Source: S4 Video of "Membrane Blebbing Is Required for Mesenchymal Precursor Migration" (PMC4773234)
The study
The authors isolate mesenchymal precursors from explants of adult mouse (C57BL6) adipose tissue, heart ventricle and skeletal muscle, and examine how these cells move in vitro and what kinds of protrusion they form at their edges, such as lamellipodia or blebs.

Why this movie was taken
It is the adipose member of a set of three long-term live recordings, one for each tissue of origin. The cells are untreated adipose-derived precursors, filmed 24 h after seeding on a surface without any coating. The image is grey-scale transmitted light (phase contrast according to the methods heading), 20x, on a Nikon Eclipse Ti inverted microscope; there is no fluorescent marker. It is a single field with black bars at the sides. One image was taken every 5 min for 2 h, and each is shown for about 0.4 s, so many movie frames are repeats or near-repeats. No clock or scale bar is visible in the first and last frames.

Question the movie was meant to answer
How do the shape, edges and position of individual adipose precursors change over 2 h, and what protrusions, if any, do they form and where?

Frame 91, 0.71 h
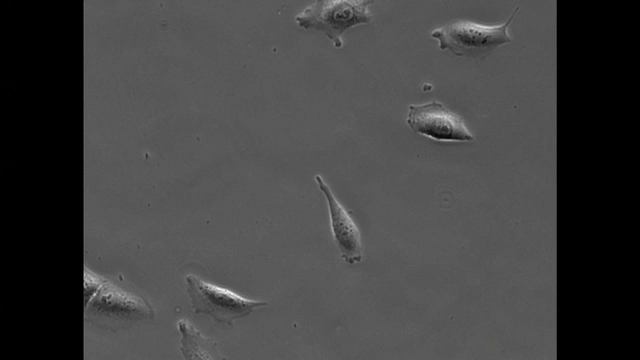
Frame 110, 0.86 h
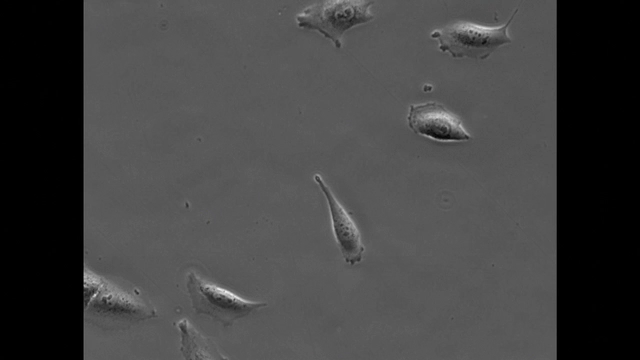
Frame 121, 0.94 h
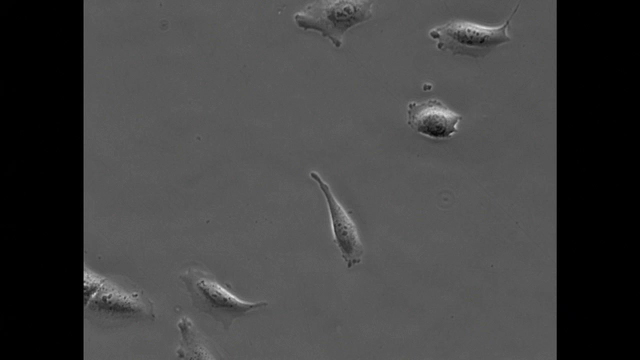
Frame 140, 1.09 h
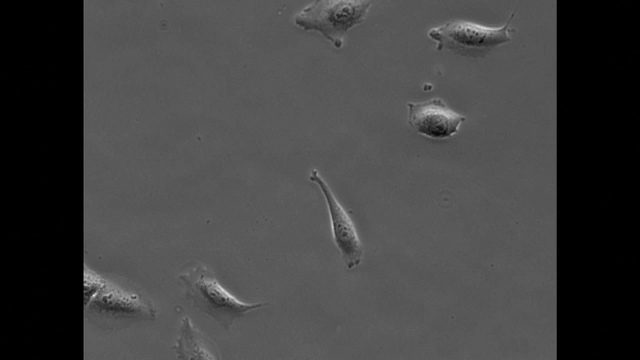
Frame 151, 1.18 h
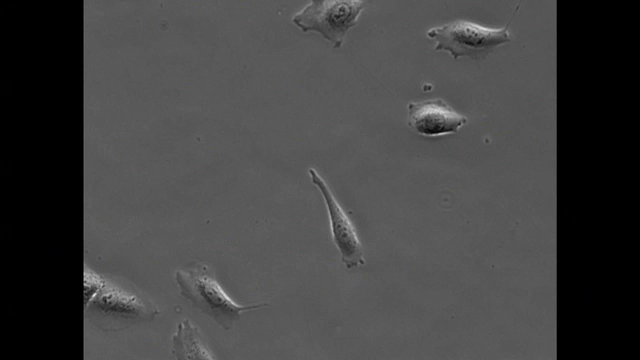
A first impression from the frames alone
A drifting particle stops on the left cell, creeps inward, and ends as a ring-like spot among its vesicles: possible capture or uptake. Seen: a dark elongated particle comes in from the upper left with other drifting debris (about 0.69 h), reaches the cell's upper side (about 0.71 h) and the thin margin near its tip (about 0.80 h), then stops drifting. From about 0.86 to 1.1 h it shifts only slightly, toward the thick cell body, becomes rounder, and by about 1.02 h looks like a dark ring that stays among the cell's other round inclusions until at least 1.38 h. Known: lamellae carry bound particles rearward with actin retrograde flow, and fibroblast-like cells can macropinocytose or phagocytose debris. Inferred: this cell, whose nucleus barely travels, may have caught the particle and carried it inward, and perhaps engulfed it. The earlier notes missed this. Simple sticking to the upper surface, or replacement by an endogenous vesicle between images, is not excluded.

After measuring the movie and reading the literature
Drifting speck lands on cell and creeps inward
In one cell of one movie, a two-lobed speck drifting in the medium stuck to the cell's thin edge and over the next 75 minutes moved towards the nucleus, turning as it went, but the images cannot show what moved it or whether the cell swallowed it.

One particle on one cell in one movie: that is the whole sample, and neither the driving force nor uptake can be tested in it.

Cells crawling on plastic meet debris. Here one piece meets the thin upper margin of a nearly stationary adipose precursor at the left edge, and is then visible in 16 images taken five minutes apart. The file consists of 26 images, each repeated ten times.

The object is real. A dark speck is near the edge in image 8, beside the cell pair in image 9, and on the lamella in image 10, where nothing lay before. Linking those three is an inference. Afterwards every step is small enough to follow. Relative to settled debris it moves 16 px towards the cell centre; its distance to the nucleoli falls from 32 to 19 px, with 11 of 15 steps inward. A settled spot beside the cell does not creep while it can be matched, and the cell's tip keeps its distance from the nucleoli. Against a private path for the particle, a nearby patch of inclusions also moves 5 px inward; the particle enters that patch late, so this control is unclean, but shared movement of cytoplasm may contribute.

It turns. It arrives as a doublet, lies nearly horizontal in images 12-13, appears mostly as one dark lobe with a bright crescent in images 15-18, and is a doublet with a strong halo from image 19 to the end. The first reader's 'ring' is the intermediate view. Identity is weakest there, and automatic detection of two lobes was unstable.

The simplest account is sticking to the outer surface and slow centripetal movement of the cortex. Beads on 3T3 lamellipodia travel towards the nucleus at the speed of actin. Ours is about ten times slower if a pixel is near 0.9 um, which is assumed; slow lamellum or poor coupling could explain this, but it counts against a simple match.

No opened film repeats it (0 of 4, sampled frames). In cardiac film S5 a cell-sized body settles on a cell and approaches the nucleolus, 27.6 to 16.7 px, but most of that change is movement of the nucleolus in an image not corrected for drift.

Engulfment is possible, since human adipose mesenchymal cells ingest beads and microbes, but phase contrast without z cannot tell above from inside. The growing halo and fading lobe fit either.

The paper uses S4-S6 only for lamellipodia with blebs; the passages and figures examined do not mention particles on cells. This is a modest single example of known behaviour. Beads with a quenchable or pH-sensitive dye would settle uptake.

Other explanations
1) Engulfment and transport of the vacuole inward, 0.30. For: ends among the inclusions, stays, dark lobe loses contrast, human adipose MSC ingest beads and yeast. Against: no cup is seen at 5 min steps; contrast change equally follows from tilt, defocus or the bright thick cell body.
2) Replacement by an endogenous vesicle after the particle left, 0.08. For: raws 15-18 show mainly one dark spot and inclusions are near; two-lobe detection was unstable. Against: steps are at most about 4 px per interval and the two-lobed shape with bright halo returns from raw 19.
3) Passive slide or the cell moving under the particle, 0.03. Against: displacement exists in the substrate frame and differs from the right-downward drift of loose debris.
4) Imaging artefact, about 0.01. Against: stage shifts are measured and removed.

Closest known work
PMC5299216 (opened by passages), nearest for the movement: poly-lysine beads at the edge of Swiss 3T3 lamellipodia travel towards the nucleus at 46.6 nm/s, equal to RFP-actin flow. Same: surface object, fibroblast, inward transport. Differs: trapped coated beads, much faster, actin tested.
PMC8742185 (opened by passages), nearest for uptake: human adipose-tissue MSC phagocytose 2 um latex (44% of cells), bacteria and yeast, with TEM. Differs: human, endpoint assays, no live path.
Known from search abstract only: PMC5719076, large phagosomes move persistently to the nucleus in macrophages; PMC2518865, retrograde surface transport of virus-like particles on HeLa protrusions.
Left as new: only one live path of an unplanned debris particle on a mouse adipose precursor.

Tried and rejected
First tracking with a wide background filter failed inside the bright cell body (amplitude near zero, crash); only its early axis angles are used. The first debris box was misplaced on a cell and replaced by true debris at (427,87). The settled-spot match fails after raw 19. Whole-field correlation was not used for correction. Automatic two-lobe detection found only one lobe in raws 11, 12, 15, 16 and 18, so the lobe count rests on enlarged images. A lasting ring was rejected. S5 was rejected as a true replicate: different body size, no drift correction, and much of the approach is motion of the nucleolus in the image. No pixel calibration, so um speeds are conditional.

